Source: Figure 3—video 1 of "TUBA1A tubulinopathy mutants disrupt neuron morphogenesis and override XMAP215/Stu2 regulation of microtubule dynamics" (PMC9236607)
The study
The authors examine two patient-associated substitutions at valine 409 of the human alpha-tubulin TUBA1A (V409I and V409A). They express normal or mutant TUBA1A in rodent neurons, and model the same changes in budding yeast and with purified tubulin, to test what they do to microtubules and cell shape.

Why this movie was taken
It shows the live assay for microtubule growth in neurons. A primary cortical neuron from a newborn rat, two days in culture, carries a plasmid that co-expresses TUBA1A and GFP-MACF43, a marker used to follow the growing ends of microtubules. The caption does not say whether the TUBA1A here is normal or mutant. Single panel; contrast appears inverted, so dark is GFP signal. Spinning disk confocal, 100x objective, 37°C; Z-series over 5 µm in 0.5 µm steps. The stated interval is 2.2 s for 4 min; the printed clock runs from 00:00:00 to 00:03:57 over 66 frames, about 3.6 s per frame, so the file may not hold every time point. No scale bar is visible.

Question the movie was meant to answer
Where in the neuron do microtubules grow, and how often, how fast and for how long?

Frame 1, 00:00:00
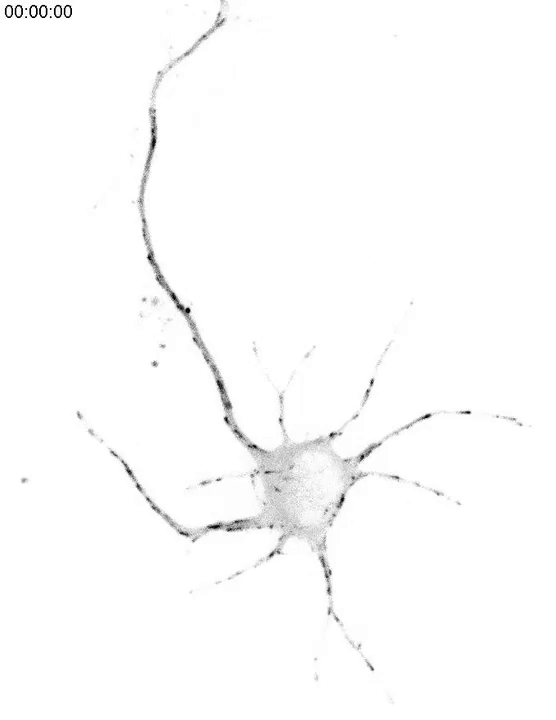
This young cortical neuron is polarising: one process, presumably the future axon, has far outgrown the seven or so thinner neurites around the cell body. Microtubules run along all of them, serving as struts and as tracks for transport. Each microtubule grows mainly at its plus end, where tubulin dimers, TUBA1A paired with a beta-tubulin, add on and briefly keep a GTP-like cap. In other work, EB proteins recognise this cap and MACF43 binds EB through a short SxIP motif, so GFP-MACF43 should mark an end only while it grows and fade when growth stops. Valine 409 substitutions could change how tubulin assembles or which proteins bind the lattice, and so alter how often, how fast and how long ends grow; which TUBA1A this cell carries is not stated.

At time zero, many short streaks line the axon-like process and the neurites, including thin distal branches, and a few lie in the cell body, so many microtubules are probably growing at once. The haze in the cytoplasm is probably unbound marker, largely absent from the pale, round area that is probably the nucleus. A still frame gives neither direction nor speed, and round, dense spots could be aggregates; movement must separate them from comets.

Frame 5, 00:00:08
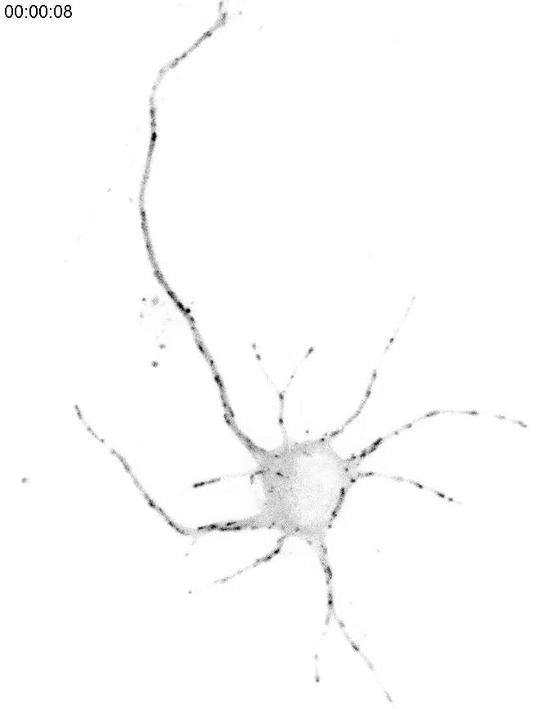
Microtubule plus ends are growing and being replaced along the neurites, while the neurites themselves hold their shape. In the unbranched neurite nearest the forked one, the leading end of a MACF43 streak advances step by step away from the cell body, as expected for a growing plus end pointing toward the tip. An isolated streak partway along the axon-like process also runs outward at every step, roughly 1.6 µm in 8 s (near 0.2 µm/s if the soma is 12–15 µm wide), so at least one axonal end grows plus-end-out. Elsewhere streaks are lost and gained within seconds: a strong one in the branched lower neurite fades, while signal strengthens at the tips of the forked neurite. The marker probably leaves an end when its cap is lost, and binds new caps as other ends resume growth, though movement out of focus could mimic either.

The round, dense spot beside the axon stays put, as do those outside the cell, so these are probably aggregates or debris, as suspected. In the thick neurite, crowded streaks prevent confident tracking, so eight seconds cannot settle overall polarity or how long growth lasts.

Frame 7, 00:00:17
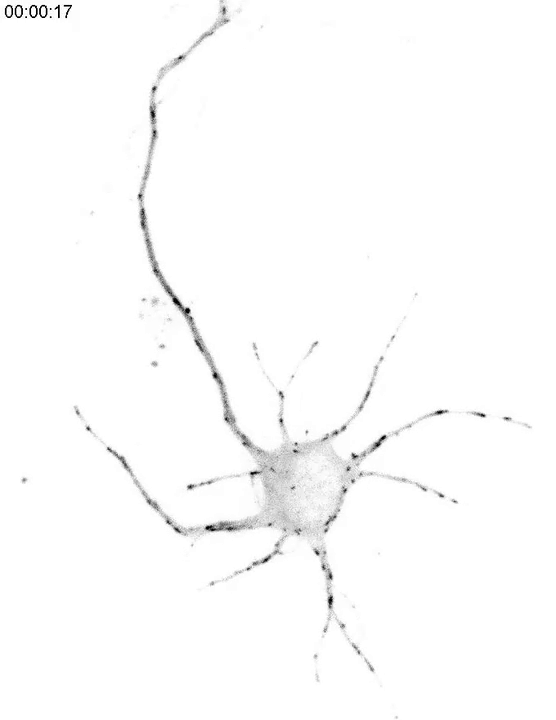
Microtubules are extending toward the tips of several minor neurites at once, so the outward growth suspected earlier in one neurite now looks more general. MACF43 streaks shift steadily distally in the short unbranched neurite opposite the nucleus and along the long curved neurite on the nuclear side, while the cell body stays put. On the same soma-size assumption, this is roughly 0.1 µm/s, slower than the 0.2–0.3 µm/s cited for neuronal polymerisation [PMC9635824], though there is no scale bar. Outward growth fits other work in which growing ends in young neurites mostly point outward, even though some of the microtubules there point the other way [PMC12718633]. No streak can be followed convincingly toward the soma.

In the short neurite, MACF43 gathers into a compact spot at the tip, perhaps because plus ends slow or meet there. One tip of the branched lower neurite dims, which would fit growth ending, or a loss of focus. The spot at the fork of the forked neurite barely moves, so it could be an aggregate or a site that successive ends pass through. The dense proximal signal of the axon shifts slightly outward, but its separate ends are hard to link over these longer steps.

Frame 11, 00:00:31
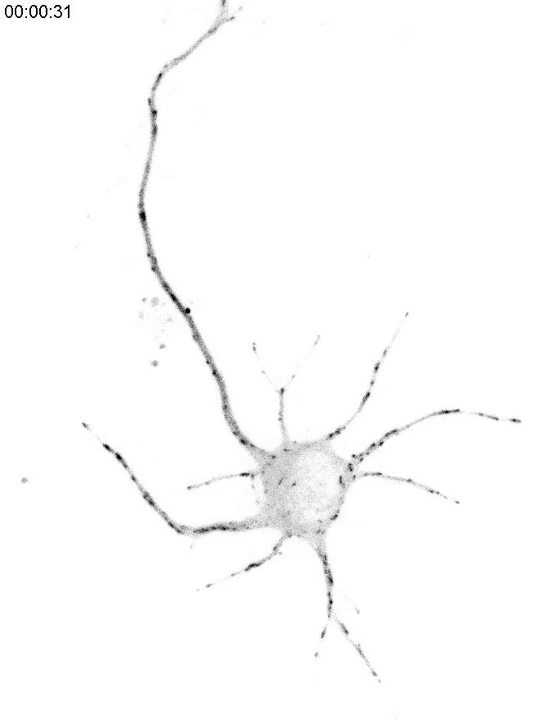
Microtubule ends keep growing outward, and some do so without a break for the whole 14 seconds, giving a first lower limit on growth duration. In the long curved neurite on the nuclear side, the front of one MACF43 streak advances at every step, by roughly 1.8 µm on the earlier soma-size assumption. That is about 0.13 µm/s, close to the first estimate. The dense group in the thick neurite also creeps distally, somewhat more slowly, but several overlapping ends probably make it up. In the distal axon, a well-separated streak runs outward through five steps at nearly 0.2 µm/s, so axonal ends too point away from the cell body and can outpace those in minor neurites.

At the tips, growth appears to end. MACF43 in the short unbranched neurite's terminal spot weakens, consistent with ends reaching the tip and losing their caps. The outermost signal also drops from several other neurites at nearly the same time, so a focus change could contribute and retraction cannot be concluded.

Short streaks cluster along the nuclear side of the cell body, near neurite bases, so growth is probably not confined to neurites. The fork spot has crept about 0.7 µm outward, which favours a slowly growing end over a fixed aggregate.

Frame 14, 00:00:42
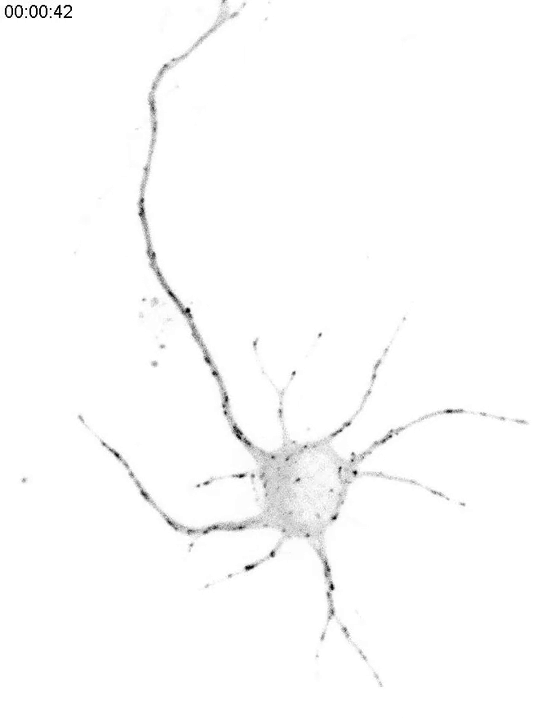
Microtubules keep growing within neurites whose tips and side branches now appear to be remodelling. MACF43 signal strengthens again in a small protrusion near the bend of the thick neurite, where weaker spots had already flickered, so a plus end has probably entered it; in other neurons such invasion can help stabilise young branches. The outermost signal moves outward by about 1 µm in the long curved and thick neurites, but recedes by a similar amount in the short neurite, where newer streaks gather just behind the tip. These opposite changes argue against a single focus shift and suggest local extension and slight retraction, though marker lost from thin tips would look alike.

The forked neurite's fork spot keeps creeping outward until 35 s and is lost by 40 s. At that step a spot strengthens about 3 µm along one branch, close to where a faint one already lay. This is better read as one end losing its cap while a different end resumes growth than as one object jumping between the two places, and it further weakens the fixed-aggregate reading.

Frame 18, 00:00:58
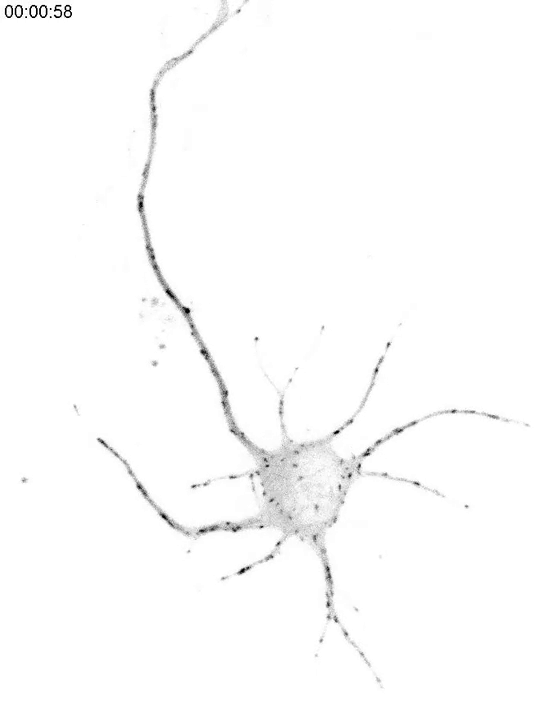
Growing microtubule ends are advancing through neurite shafts, while growth is lost or thinning out in several distal stretches. Between the thick and branched lower neurites, a dense MACF43 group creeps distally by about 1.3 µm in 16 s (roughly 0.08 µm/s on the soma-size assumption), yet the faint tip beyond it disappears. In the thick neurite, part of the dense group breaks up at about 53 s and its leading streak gains little, while an isolated streak farther out keeps moving toward the tip at about 0.1 µm/s. The gap between them probably lacks growing ends, although a thin segment leaving focus would look similar.

The spot in the forked neurite's branch creeps on toward the tip by nearly 1 µm as it fades, which fits a slowly growing end losing its cap and not a durable aggregate. Signal in the small protrusion dims and then returns slightly farther out by 58 s, so ends may be reaching into it repeatedly.

Meanwhile, more short streaks appear in the cell body, probably new growth there, though focus could contribute. The dense cluster at the axon base disperses, but crowding hides where its ends went.

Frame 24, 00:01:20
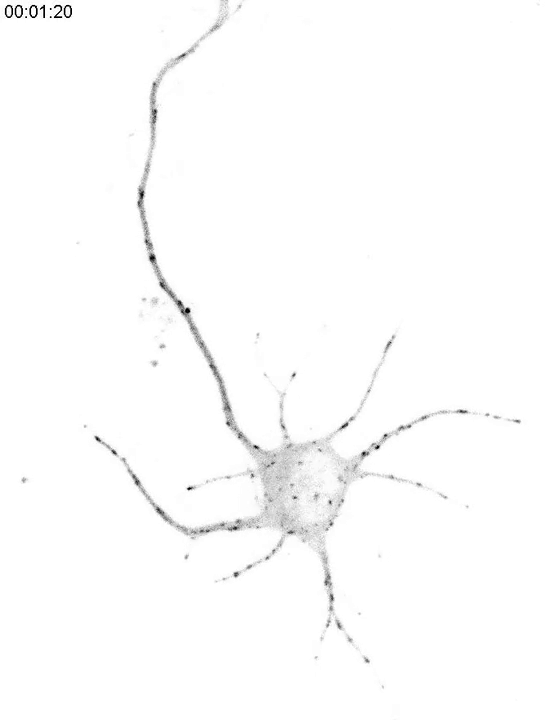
Microtubule ends are still running outward, but only some have reached a neurite tip, and fewer ends seem to be growing in the shafts behind them. In the neurite nearest the forked one, a MACF43 streak advances roughly 3 µm in 22 s. If it is one end, that is about 0.14 µm/s on the soma-size assumption, among the faster minor-neurite runs so far. It is still well short of the distal point where signal lay in the first 20 s, so it has not reached the tip. In the short neurite, a streak advances about 1 µm and again forms a compact spot at the tip. This repeat supports the tip as a place where outward-growing ends slow or meet.

The dense group in the neurite between the thick and branched lower ones keeps creeping outward until about 69 s, then splits: its front slows, while its rear part falls back and weakens, as if several caps were lost close together. Proximal axonal streaks also thin while the diffuse marker remains, so fewer growing ends is likelier than the axon simply leaving focus. Several spots now lie over the nuclear area, probably ends in cytoplasm above or below the nucleus.

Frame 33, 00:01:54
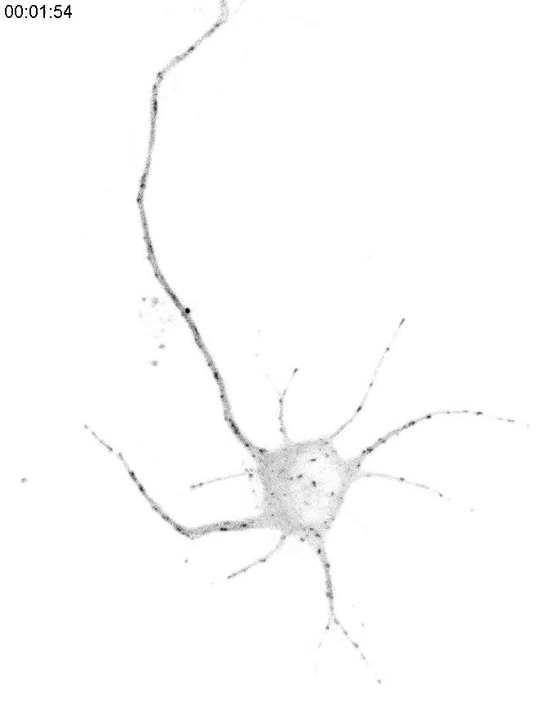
Microtubule ends are still pushing outward while growth restarts in the proximal axon. In the neurite nearest the forked one, the same MACF43 streak continues without a visible break, covering roughly 4 µm in 34 s (about 0.12 µm/s on the soma-size assumption). Its front has now been followed for nearly a minute, so some growth, by one end or a tight group, lasts far longer than the first 14 s limit. It is advancing into a distal stretch that had held signal in the first 20 s and then dimmed, so neurite extension need not be involved.

The short neurite's terminal spot instead weakens sharply within about 5 s, leaving only faint signal, fitting another arrival followed by cap loss.

In the proximal axon, strong streaks return by about 98 s and shift away from the cell body. The earlier thinning was therefore temporary, perhaps reflecting uneven bouts of rescue or new growth. Over the nuclear area, streaks point in varied directions and turn over within seconds, supporting growing ends rather than aggregates, in a less aligned array than the neurites.

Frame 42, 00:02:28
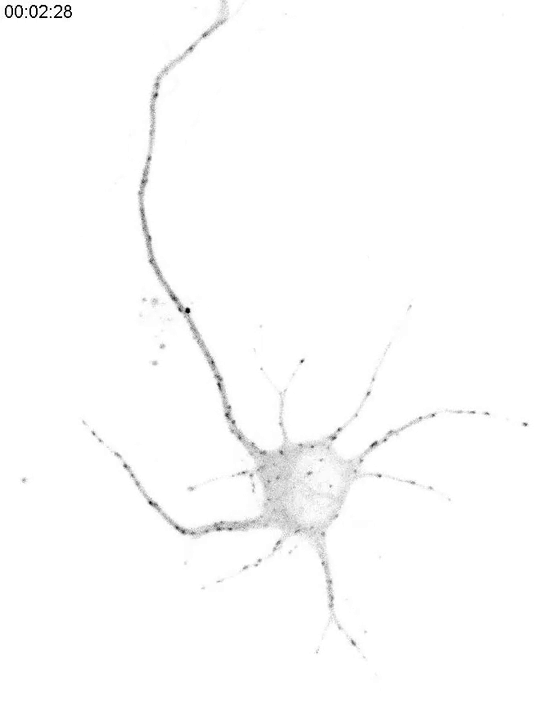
Microtubule growth continues at different paces in neighbouring branches. In the forked neurite, a MACF43 spot moves about 1.5 µm toward one tip and becomes compact and strong by about 143 s, while new spots appear along its previously faint sister branch, so growing ends have probably entered both. In the branched lower neurite, the outermost signal of the longer branch slips slightly back and is lost after about 130 s, as a spot in the other branch keeps moving toward its tip. Cap loss or local retraction could explain the loss; such opposite changes make a single focus shift less likely.

In the neurite between the thick and branched lower ones, a faint distal streak brightens and advances steadily by about 1.5 µm (near 0.05 µm/s on the soma-size assumption), and a stronger one follows behind it, so growth there has recovered in strength. In the neurite nearest the forked one, the long run gains another 2.5 µm but slows to about 0.07 µm/s and dims. Its front has now been traced for about 90 s, perhaps slowing as it nears the tip.

Spots in the cell body become slightly fewer from about 141 s, but they remain common, so no clear pause in growth there can be claimed.

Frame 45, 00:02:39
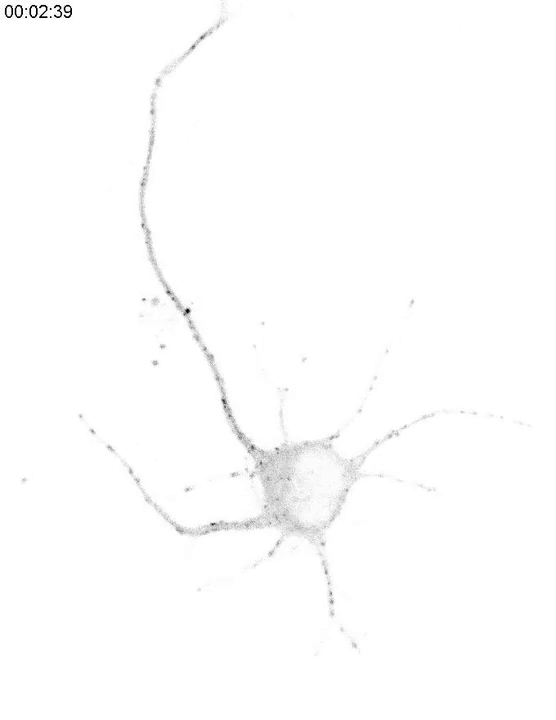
Microtubule ends keep arriving at neurite tips, and the abrupt weakening across the cell is probably not a wave of catastrophes. MACF43 signal drops in nearly all neurites together between 154 and 159 s. The immobile spot beside the axon also shrinks while nearby debris sharpens, so a focus shift likely contributes and counts of growing ends in this last step are unreliable.

Before that, the thick neurite's outermost streak gains roughly 1 µm (about 0.1 µm/s on the soma-size assumption). In the neurite nearest the forked one, the long run carries on slightly farther out, so it has now lasted about 100 s, unless a second end has taken over. The short neurite's terminal spot forms again by 154 s, supporting repeated arrivals.

The compact spot in the forked neurite dims by 152 s, before the general drop, yet its position still edges outward. Its cap may be shrinking, or fewer ends may remain in the cluster, but growth there has not clearly stopped.

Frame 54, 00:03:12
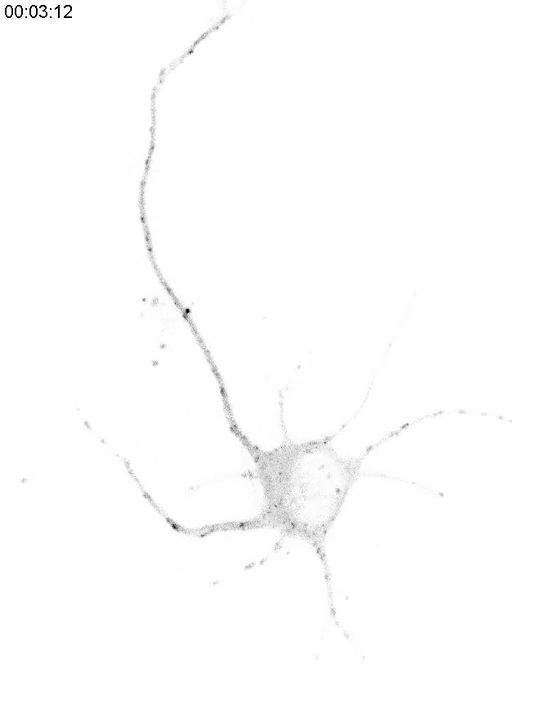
Microtubules keep growing in the axon and larger neurites, and the earlier widespread weakening was indeed mostly optical: MACF43 streaks return in nearly every neurite by 174 s while the nearby debris fades, then the thinnest neurites dim again by 181 s as the debris sharpens. The late losses in the forked neurite and its neighbour therefore cannot be counted as catastrophes; in both, the outermost spot is found slightly farther out by 177 s, so growth probably continued through the dimming.

Growth also persists in the cell body, where MACF43 spots over the nuclear area come and go between steps. In the long curved neurite, a streak strengthens and creeps distally by about 2 µm, near 0.08 µm/s on the soma-size assumption, probably several overlapping ends. Another, at the thick neurite's bend, moves outward more slowly, by a little under 1 µm in the last 18 s, so ends are slowed there but not stopped.

In the neurite between the thick and branched lower ones, the outermost streak advances about 1 µm by 177 s and then vanishes with the general dimming. Such changes in the farthest visible signal cannot be read as retraction.

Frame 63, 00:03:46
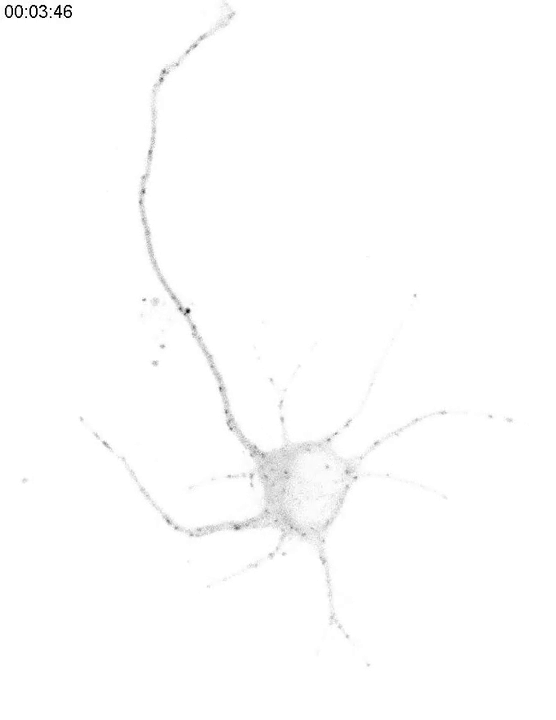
Microtubule growth continues to renew itself across the neuron, with ends lost in one stretch as others grow nearby. In the neurite between the thick and branched lower ones, a dense MACF43 spot creeps distally by about 2 µm over 27 s (roughly 0.07 µm/s on the soma-size assumption), then disperses, consistent with a slow run ending in cap loss. The strong streak at the thick neurite's bend thins after about 197 s while a weaker part moves on outward. This favours temporarily clustered ends over a fixed aggregate, and by 215 s new streaks occupy that neurite's tip. In the neurite nearest the forked one, tip signal reaches its farthest point at about 199 s and is then lost, as if growth had reached the end of the neurite.

MACF43 now collects at the distal axonal bend and the fork of the branched lower neurite, where ends may slow or be repeatedly replaced. Beyond that fork, the outermost signal lies about 1 µm farther out, suggesting slight extension, though focus could contribute. Both branches of the forked neurite regain spots, so their earlier dimming was not lasting loss. In the cell body, spots remain but thin out over the nuclear area, where the faint signal makes late counts uncertain.

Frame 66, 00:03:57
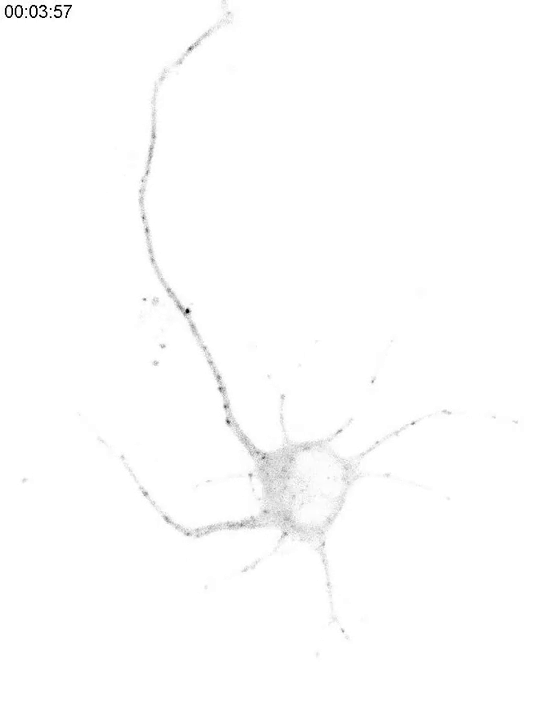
Microtubules are still growing outward as the recording ends. In the stem of the forked neurite, a MACF43 spot climbs about 0.8 µm toward the fork in 11 s (roughly 0.07 µm/s on the soma-size assumption), and the long curved neurite's outermost signal gains nearly 1 µm. In the thick neurite, a dense proximal spot holds its place, then disperses, probably as its caps are lost.

Between 233 and 237 s, signal drops together in the forked branches, the neighbouring neurite's tip and the thick neurite's end, while proximal axonal spots strengthen. A focus change probably contributes, so these losses are not clear catastrophes. The cluster at the long curved neurite's base fades too, and remains ambiguous.

Over four minutes, microtubules grew in the axon, minor neurites and cell body. Trackable runs in the axon and neurites were overwhelmingly outward, about twelve for each inward one. Most moved at only 0.03–0.1 µm/s and the fastest, in the axon, near 0.2 µm/s; many lasted tens of seconds and one front about 90 s or more. Crowding and focus prevent a reliable frequency, and without the genotype or a comparison cell these values say nothing about V409 substitutions.

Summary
This polarising neuron keeps renewing its microtubules while its overall form, one axon-like process and several minor neurites, persists. GFP-MACF43, known to be recruited by EB proteins, probably marks plus ends only while they grow. At 0 s, streaks already occupy the axon-like process, neurites and cell body. From the first 8 s, trackable streaks advance outward in minor neurites and also in the axon. In the neurite nearest the forked one, a single front, made by one end or a tight group, runs outward from 58 to at least 148 s, slowing on the way. Proximal axonal streaks thin by 80 s and return by about 98 s. Spots over the nuclear area become more numerous by 80 s. From 125 to 148 s, signal rises in some branches and falls in others, as expected if ends start and stop locally. The widespread weakening at 154–159 s was largely optical, since streaks returned by 174 s and several runs had moved on meanwhile. Outward growth continues at 237 s, although the cell-body signal has fallen to about 60% of its starting level, so bleaching and focus drift may hide late ends.

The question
The movie answers this partly. Where: microtubules grow in neurite shafts, tips and branches, the axon-like process and the cell body (0, 31 and 80 s). Growing ends point outward in the axon and in the minor neurites alike, with about twelve outward runs for each inward one; the few inward tracks are no more than chance linking could give. How fast: most runs moved at about 0.03–0.1 µm/s and the fastest axonal streaks near 0.2 µm/s (0–8 and 17–40 s). This assumes a 12–15 µm soma, dense groups may contain several ends, and fast ends are the hardest to link. Other work cites 0.2–0.3 µm/s for neuronal polymerisation [PMC9635824]. How long: many tracks persisted for 20–40 s and one front for about 90 s (58–148 s), though successive ends could contribute. How often: crowding, focus changes and the roughly two-fifths of time points that appear to be missing prevent a count of starts. With one cell of unstated genotype, no effect of V409 substitutions can be judged.

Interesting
1. MACF43 repeatedly gathers at the short neurite's tip (about 8–24, 74–85 and 152–159 s), then weakens or disperses. Plus ends may slow and lose their caps there. Confidence is moderate. Two-colour imaging of MACF43 with sparsely labelled tubulin and a membrane marker would separate pausing, shrinkage and tip retraction.

2. Spots over the nuclear area are sparse at 0 s, more numerous from about 80 to 150 s and faint at 237 s. The cell body may nucleate or rescue more microtubules in that period, but focus drift could expose different cytoplasmic layers. Confidence is low. Deeper stacks with focus lock, then washout after nocodazole with a γ-tubulin marker, would test this.

3. Neighbouring branches behave differently: around 130–148 s, the outermost signal of one branch of the branched lower neurite is lost while a spot in the other keeps moving toward its tip. Branches may compete for growing ends, or each may vary independently. Confidence is low. Longer recordings with a membrane marker, plus local light-controlled microtubule inhibition in one branch, could show whether growth rises in its sibling.

